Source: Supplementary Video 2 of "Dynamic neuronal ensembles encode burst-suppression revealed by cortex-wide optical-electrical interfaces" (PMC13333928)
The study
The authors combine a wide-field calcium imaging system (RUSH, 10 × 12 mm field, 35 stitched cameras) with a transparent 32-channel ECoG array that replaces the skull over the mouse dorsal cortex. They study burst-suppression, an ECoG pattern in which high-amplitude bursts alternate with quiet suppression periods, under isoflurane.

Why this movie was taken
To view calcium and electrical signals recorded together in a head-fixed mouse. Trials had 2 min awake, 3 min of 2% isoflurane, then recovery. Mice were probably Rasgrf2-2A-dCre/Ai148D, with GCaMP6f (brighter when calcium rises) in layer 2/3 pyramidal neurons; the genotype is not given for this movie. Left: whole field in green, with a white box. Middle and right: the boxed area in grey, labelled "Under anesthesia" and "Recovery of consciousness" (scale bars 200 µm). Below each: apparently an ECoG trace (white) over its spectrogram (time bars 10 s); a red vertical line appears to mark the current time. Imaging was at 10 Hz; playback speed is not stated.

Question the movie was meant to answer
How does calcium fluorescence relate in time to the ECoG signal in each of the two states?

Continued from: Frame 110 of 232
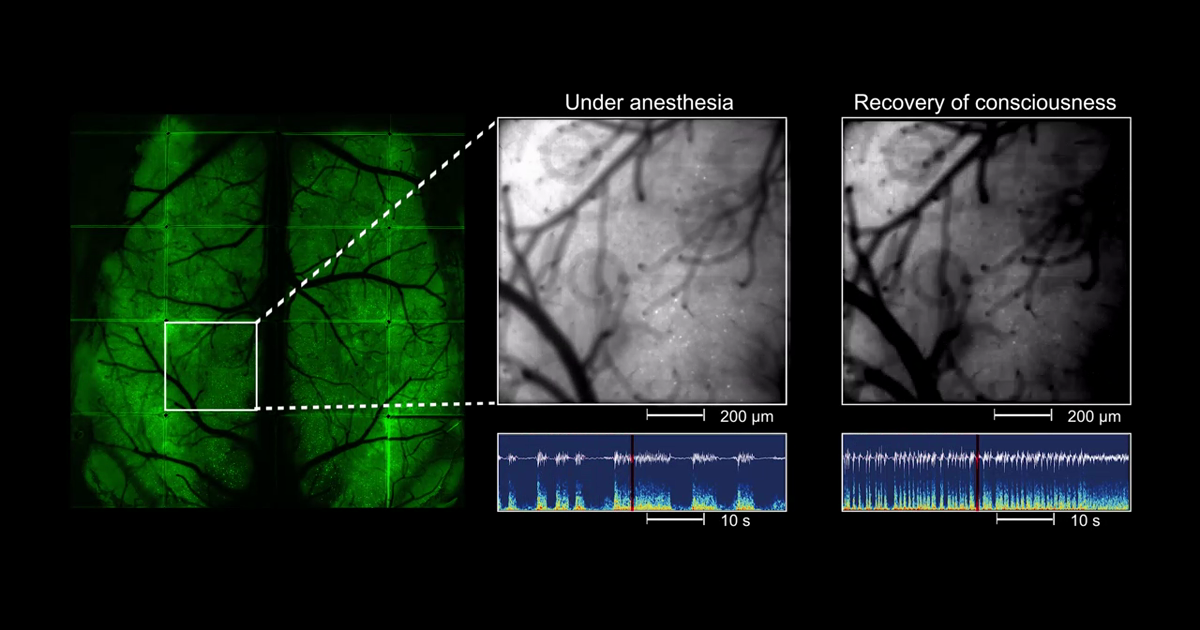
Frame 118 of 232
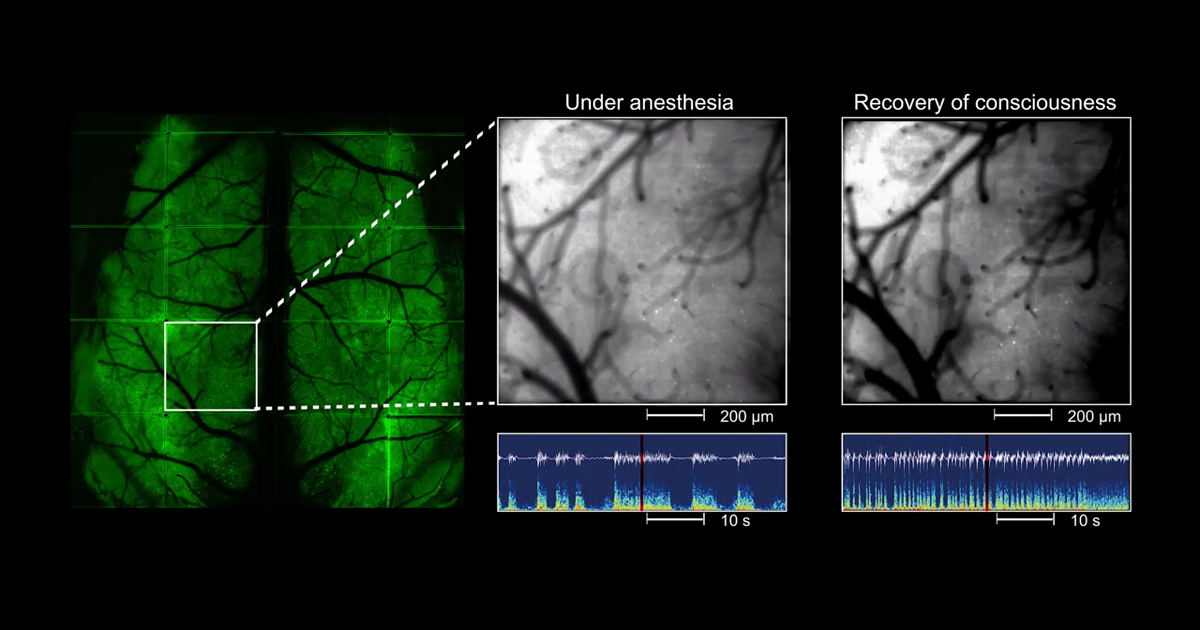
The recovering layer 2/3 network fires two more shared volleys, the second larger than the first. The boxed patch brightens within about 0.4 s and fades again, less than a second after the previous flash; it stays dim for only a few tenths of a second, then climbs steeply once more. Each rise trails renewed ECoG deflections by about 0.4 s, and the dim spell follows a brief electrical pause. Points in its posterior and medial part, probably somata, sharpen along with the diffuse glow, many where they appeared before, which supports repeated recruitment of the same cells. During the pause too few spikes probably reach these cells to outpace clearance; recurrent excitation may rebuild then, though the movie does not show what triggers the next volley.

Under isoflurane, the long burst continues on the ECoG, yet the patch dims modestly and its points become fainter and fewer. Firing in superficial cells has probably weakened since ignition, although rising blood volume could also absorb light. I should therefore qualify the last note: an ongoing burst does not hold calcium at a fixed level.

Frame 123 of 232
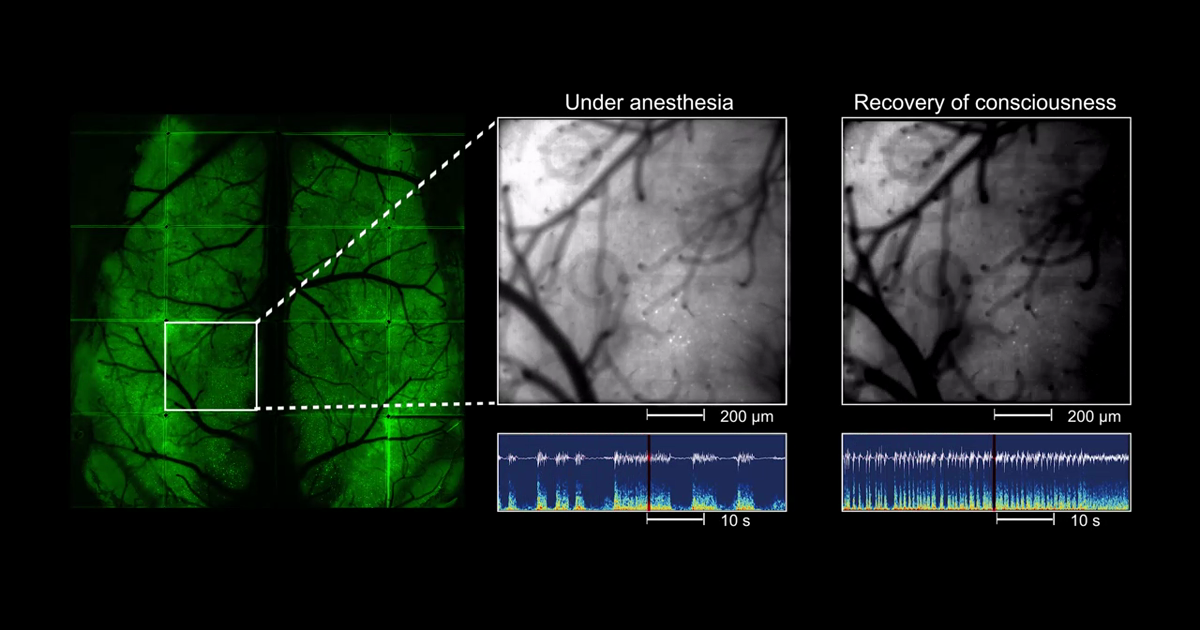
Under isoflurane, the cortex recruits its layer 2/3 cells again within the same long burst. The boxed patch stays relatively dim for about half a second, then brightens slightly over the next few tenths. Posterior points, probably somata, become sharper and more numerous, many at the sites that lit up at ignition. The ECoG shows no suppression gap here, so one electrical burst can contain more than one calcium rise; in rats, isoflurane bursts usually hold several superficial calcium waves (PMC7835516). Recurrent excitation probably waxes and wanes as synapses and intrinsic currents fatigue and recover. The quick rebound of point-like sources makes rising blood volume a weaker explanation for the dimming in the last note.

The recovering network meanwhile ends its volley. Its patch holds much of its glow, with points still sharp, for about 0.4 s, then drops abruptly and settles dim, leaving a few points faintly visible. The ECoG shows the same outline slightly earlier: a run of deflections lasting more than 1 s, then a gap of about half a second. Repeated deflections probably kept cells firing and calcium raised until the drive stopped and clearance took over.

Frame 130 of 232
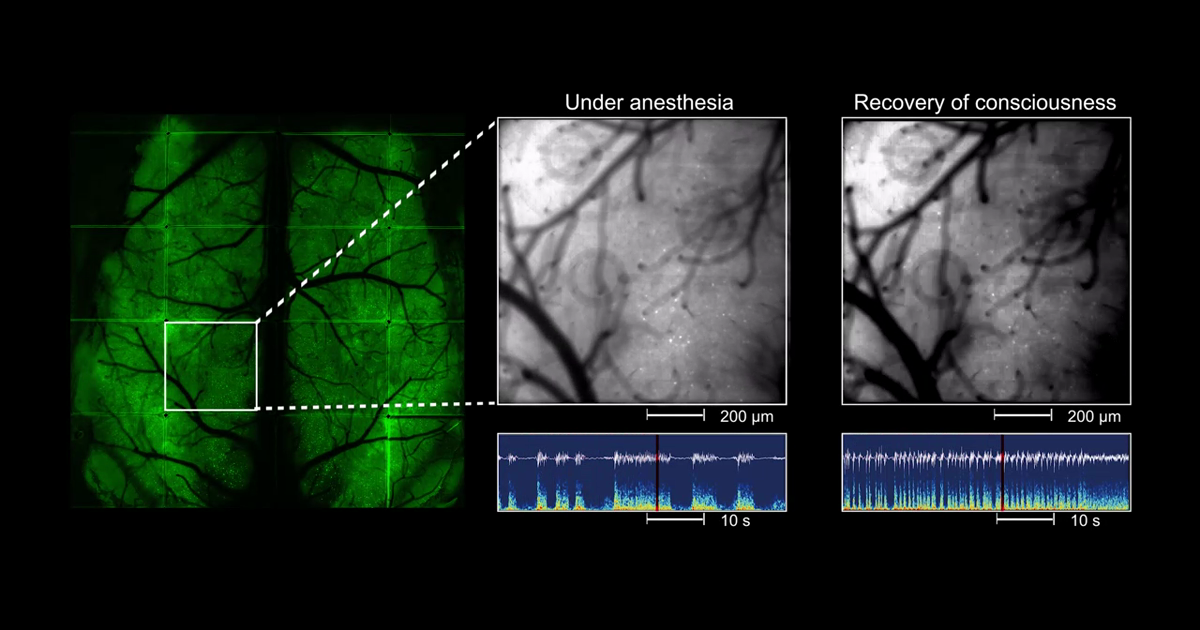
The recovering layer 2/3 network fires yet another shared volley after a quiet spell of several tenths of a second. Its patch dims a little further, then brightens over roughly 0.8 s, in successive steps rather than one jump, and is still rising at the end. The ECoG contains two strong deflections about 0.6 s apart in this interval, and the calcium steps follow them with the usual short delay. The second response therefore probably builds on the first before GCaMP6f has decayed, so the climb is a sum of two volleys rather than one slow recruitment.

Some posterior points, probably somata, reappear at earlier sites, but others now stand out more anteriorly, between the large vessels. I should therefore qualify the idea that the same cells are recruited each time: a recurring group probably fires with a varying set of others.

Under isoflurane the long burst continues; the patch slips slightly dimmer while its posterior points persist, consistent with somewhat weaker but ongoing firing.

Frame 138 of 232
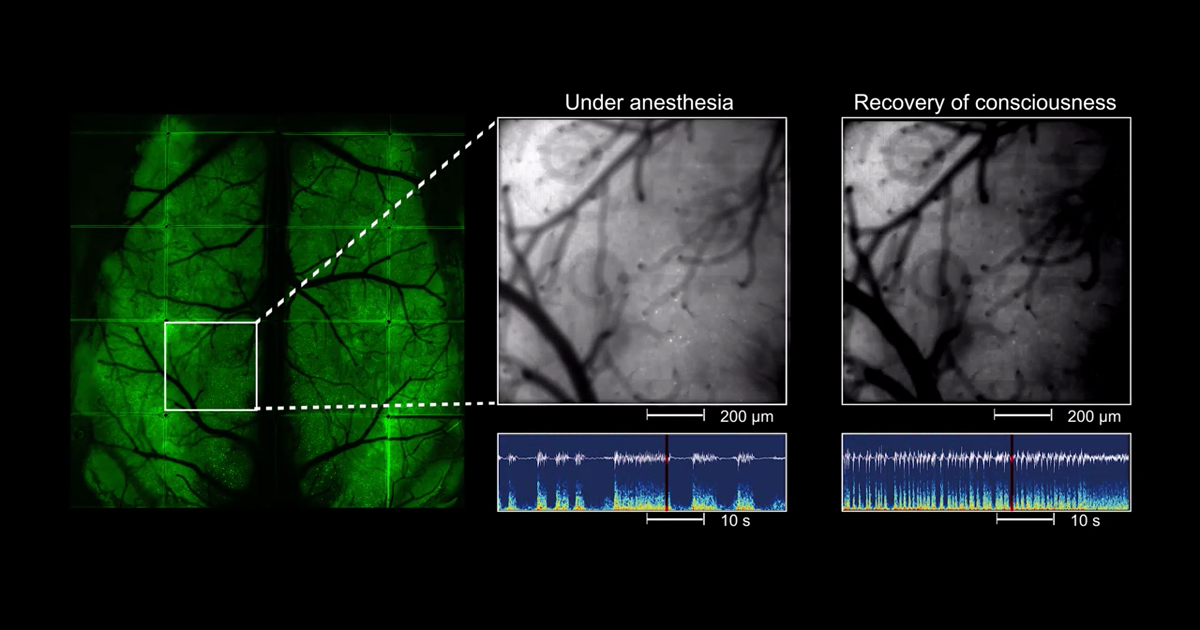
The recovering layer 2/3 network ends one volley and fires a second before calcium clears. The boxed patch brightens slightly more for about 0.2 s, drops sharply in the next step, then climbs again over about 0.8 s to a smaller peak before falling to its dimmest in this interval. The ECoG runs just ahead: a brief quiet moment precedes the drop, a further run of deflections precedes the rebound, and another quiet moment precedes the final fall. Much of the bright anterior group of points, probably somata, fades with the first drop, whereas posterior points sharpen again at the rebound, so the two volleys probably recruited different mixtures of cells.

Under isoflurane, the long burst nears its end, and the patch dims gradually while its posterior points become fainter and fewer. Superficial firing is probably waning before the ECoG flattens, although growing blood volume could also darken the patch. This differs from the first three bursts, where calcium was highest after the ECoG had flattened, so the timing of calcium relative to the burst's end is not fixed.

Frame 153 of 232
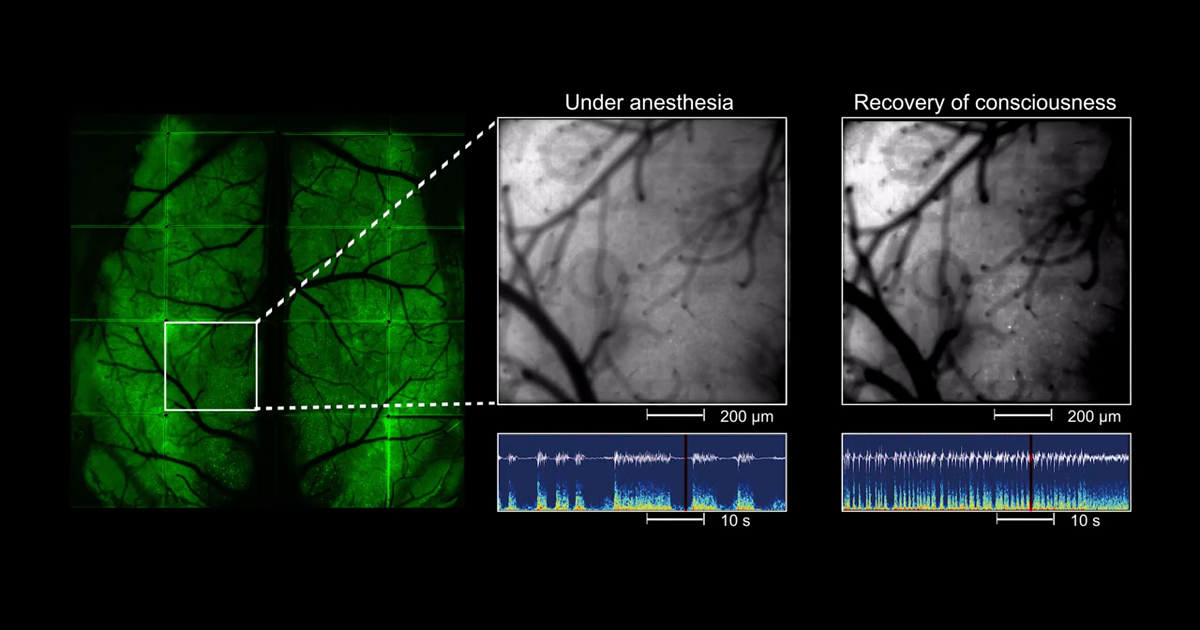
The anaesthetised cortex ends its longest burst and enters suppression, and layer 2/3 calcium drains away. The ECoG goes flat as the cursor leaves the burst, and the boxed patch, already dimming, fades over a further 1 to 2 s, then stays dim. Its posterior points, probably somata, persist briefly before disappearing into the glow. With few spikes to replace it, calcium is probably pumped out and buffered. The fade outlasts single-spike GCaMP6f decay, so a few late spikes, large accumulated loads or slow blood-volume change may prolong it.

The recovering network fires four volleys about 0.8 s apart. Three are weak, lifting the patch only modestly with a few points, including some anterior ones, and each fades back to the dim level; the fourth is the brightest here, with many posterior points sharp. Each follows an ECoG deflection by about 0.4 s, and the strongest follows the longest run of deflections. Recruitment of superficial cells thus looks graded with the electrical drive, not all-or-none. The opposite trends show these are separate activity states, not a shared display change.

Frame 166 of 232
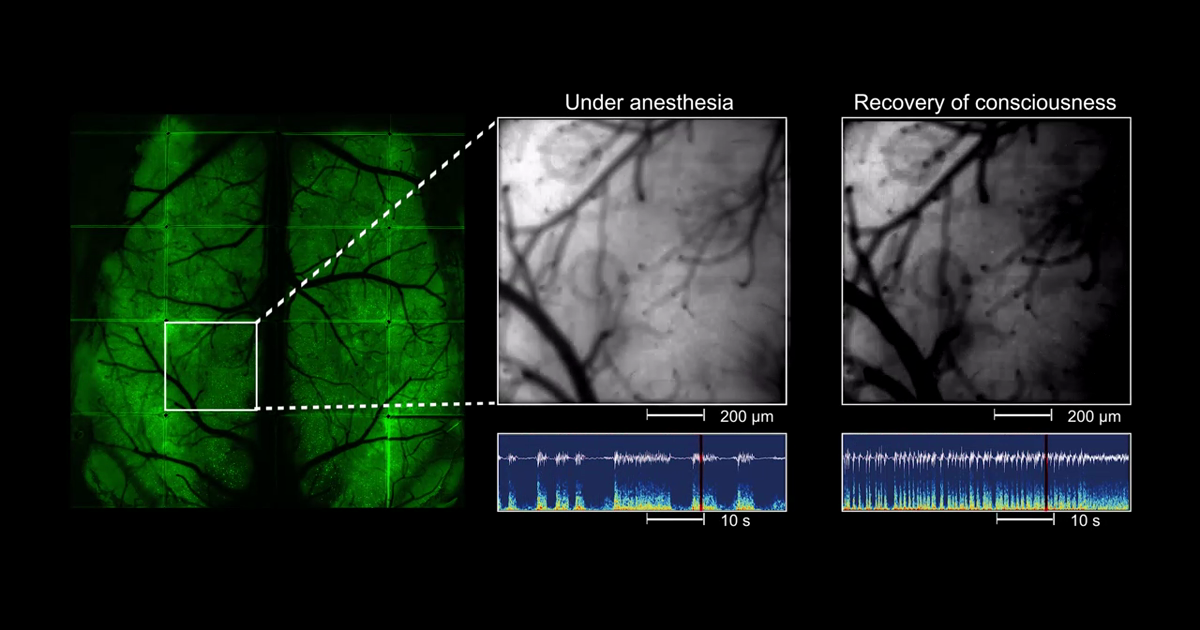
The anaesthetised cortex leaves suppression for its sixth burst, but layer 2/3 calcium again rises late. The boxed patch stays dim as the cursor enters the burst and brightens broadly over the last few tenths of a second, starting about 1.1 s after ECoG onset. This resembles the first three bursts, though here the ECoG is still active, and contrasts with the prompt rise at the longest one. Such a delay exceeds GCaMP6f's normal rise time. It is also hard to explain by spread from another area, because bursts in isoflurane-treated rats cross the cortex in about 100 ms (PMC7835516); superficial cells here may join late after deeper-layer currents, or the cursor may be misaligned. Few points stand out, so the rise is mainly diffuse glow, probably neuropil and blurred somata.

The recovering network ends its strong volley: most posterior points, probably somata, fade within about 0.8 s. Another patch-wide rise of about a third follows, lasting about 1 s, then a small one, before the patch falls to its dimmest here. Both trail runs of ECoG deflections by about 0.4 s, and the falls follow short quiet moments, so smaller volleys still engage the whole patch.

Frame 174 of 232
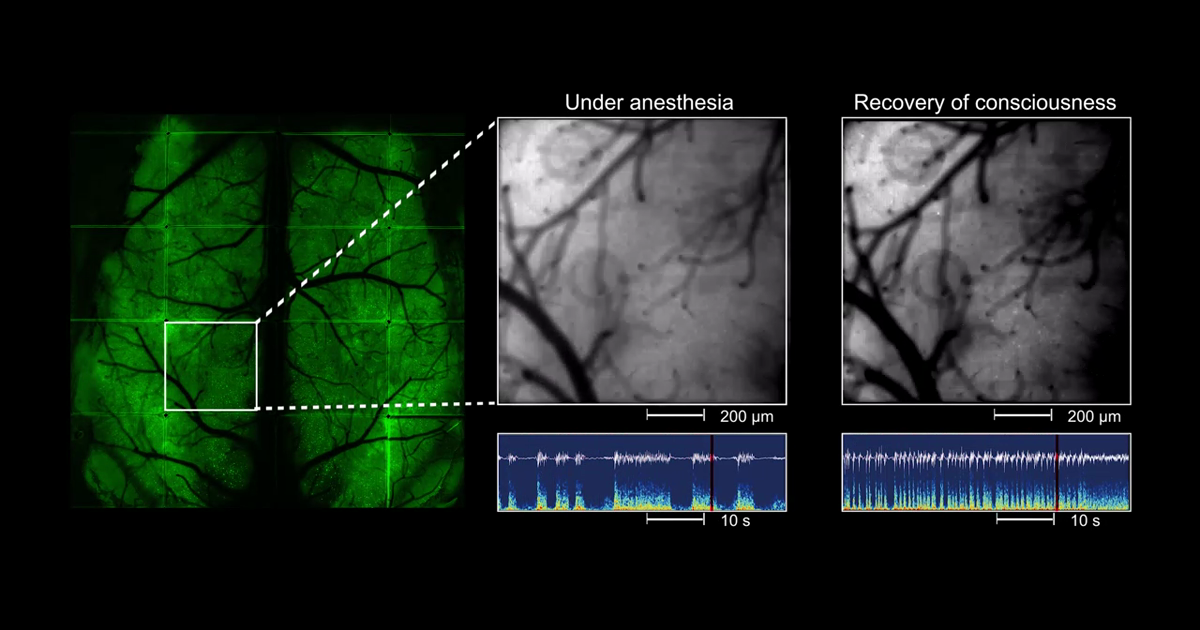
Under isoflurane, layer 2/3 recruitment builds late in the sixth burst and then collapses. The boxed patch stays bright for about 1.5 s while posterior points, probably somata, sharpen and multiply. This refines the last note: the rise was mostly diffuse at first, and cells emerged later. Neuropil input probably preceded strong spiking. Within the final 0.2 s, as the cursor nears the burst's end, patch and points dim together. So steep a loss suggests firing stopped almost synchronously, perhaps as excitation fatigued. But nearly the whole signal goes in one step, faster than the recovering flashes decay, so skipped images or video encoding probably sharpen it. Unlike after the first three bursts, calcium does not stay high into the quiet gap.

The recovering network fires a weak volley, then a stronger one. Its dim patch brightens a little with fine posterior points, fades back completely, then brightens clearly within 0.4 s, again just after a renewed run of ECoG deflections. A conspicuous point beside the large anterior vessel now joins brighter posterior ones, supporting graded recruitment of a varying set of cells.

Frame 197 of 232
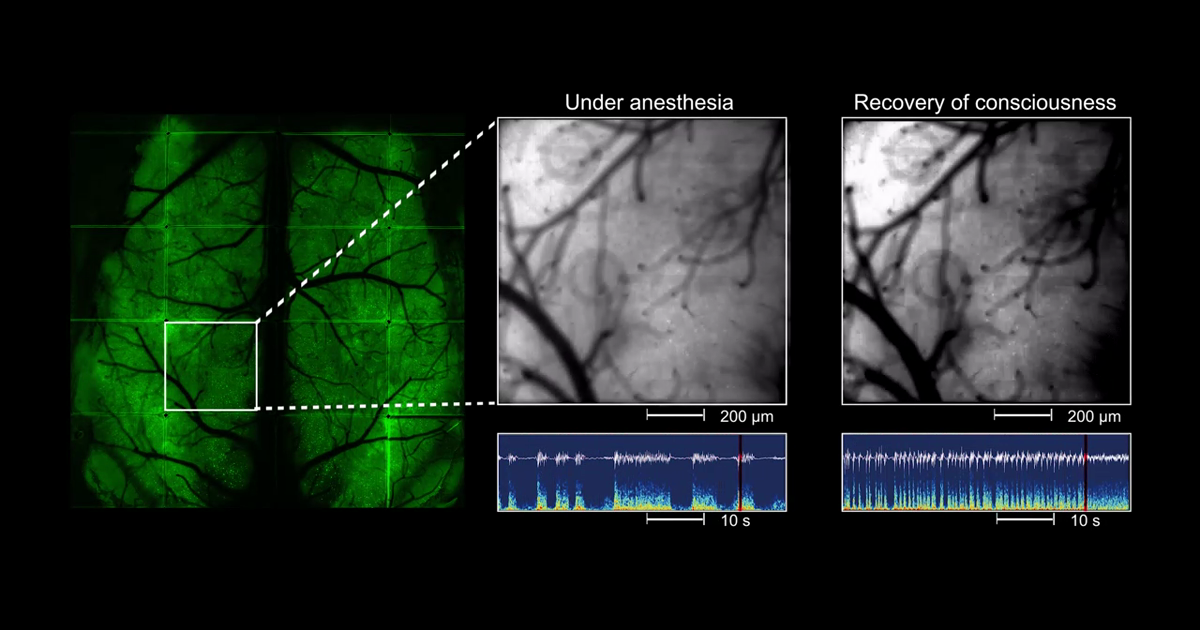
The anaesthetised cortex passes through suppression and ignites a seventh burst, and layer 2/3 calcium follows promptly. Over about 4 s the boxed patch stays dim as the ECoG flattens, so the fall at the sixth burst's end was a lasting drop in firing, even if its speed was exaggerated. At the new burst's onset the patch brightens broadly within about 0.4 s, and posterior points, probably somata, emerge. This resembles the longest burst, not the late sixth. A faint slow ECoG swell precedes this burst, as it did the longest one, so weak activity beforehand may prepare superficial cells to join at once.

The recovering network fires repeatedly. Its patch climbs over about 1 s to a peak with many posterior points, drops within 0.4 s, flashes twice more weakly, then brightens to its strongest level here, its anterolateral cortex saturating the display. These rises again trail runs of ECoG deflections, the last of them the final large ones before the trace shrinks. Probably more cells and neuropil fire together in this volley. Both patches rise almost together, so a display contribution is possible, but the emerging points favour calcium.

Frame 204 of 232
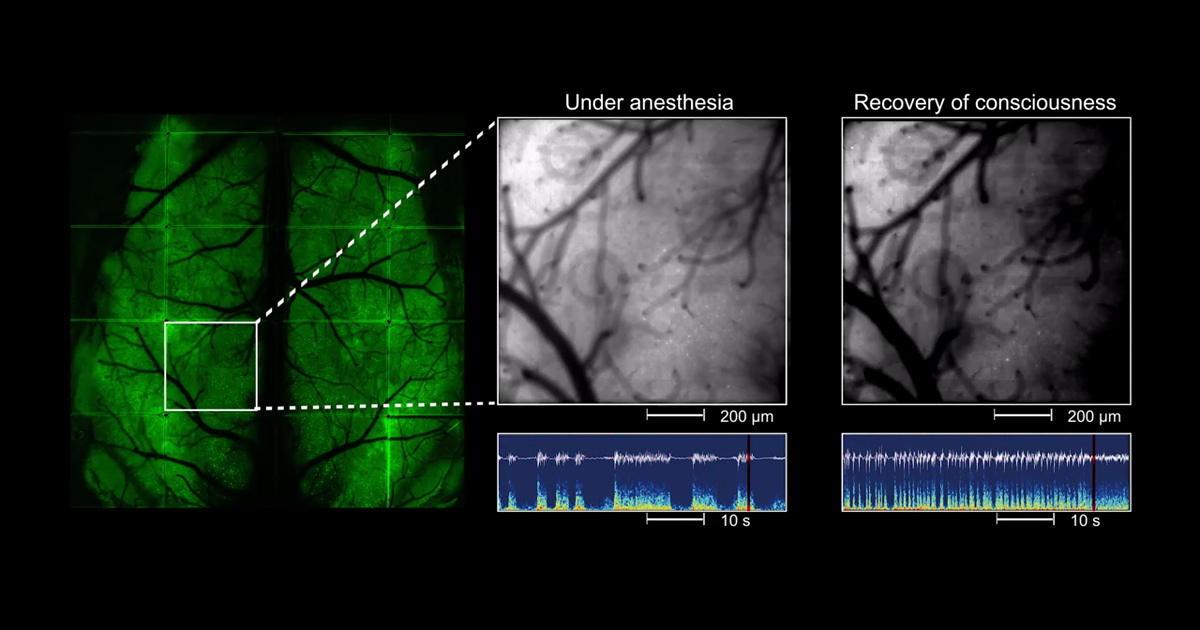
The recovering layer 2/3 network ends its strong volley just as its ECoG settles into small, continuous activity. Its patch peaks within about 0.2 s, with many posterior points, probably somata, then loses most of its glow over the next 0.6 s and stays fairly dim apart from one small flicker. Shared firing has probably weakened, letting calcium clear. A few isolated points remain or emerge against the dimmer background, including one in the anterolateral cortex and a bright posterior one, which suggests that single cells fire without recruiting their neighbours. Such desynchronisation is known to accompany smaller ECoG as anaesthesia lightens, but about 1 s is too little to establish it here.

Under isoflurane, the seventh burst continues; the patch stays bright while posterior points become sharper and more numerous, so superficial cells are still firing or holding calcium. The two patches now diverge, which weakens the display contribution considered earlier.

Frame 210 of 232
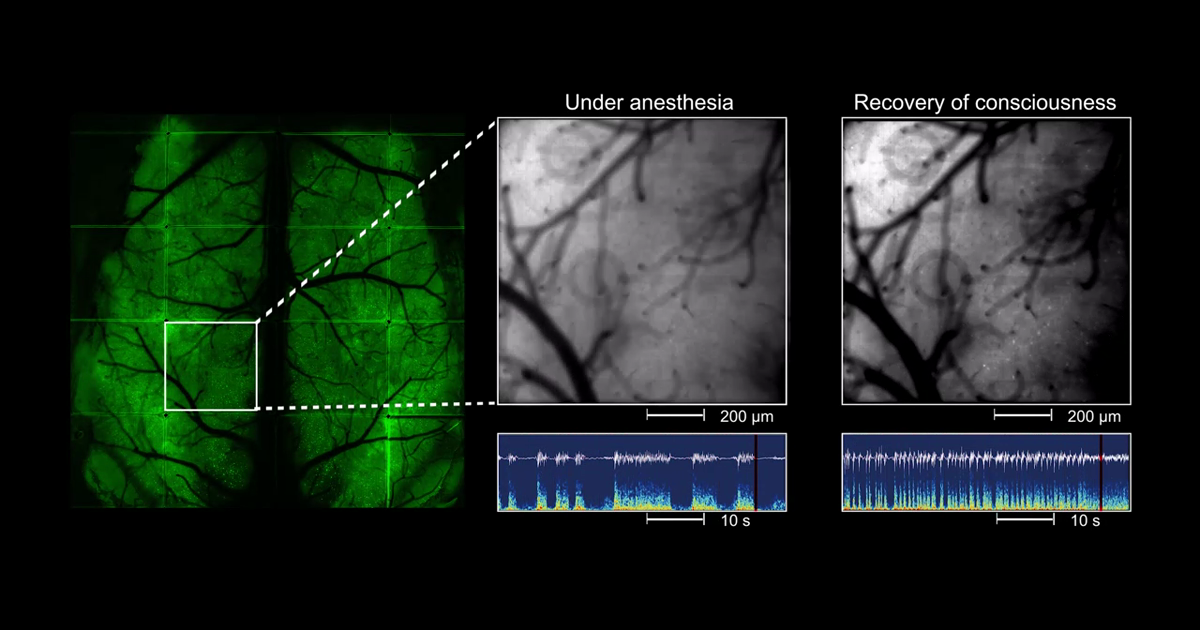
The anaesthetised layer 2/3 network shuts down as its seventh burst ends. Calcium holds high, even rising slightly, for about 1 s, then drops abruptly in the last 0.2 s, just after the cursor passes the burst's trailing edge, and the posterior points, probably somata, vanish into a dim glow. As with the sixth burst, firing probably stopped almost together, although so steep a single step is probably sharpened by skipped images or encoding.

The recovering network becomes active again even though its ECoG stays small and continuous. Over roughly 0.6 s its patch brightens moderately, then stays raised while many posterior points sharpen and others appear medially. Many cells are probably firing at scattered times, so calcium adds up across the patch while their synaptic currents largely cancel in the ECoG; a weaker shared volley would look similar. I should therefore qualify the last note: small ECoG here does not mean only isolated cells fire, and raised calcium does not require large deflections.

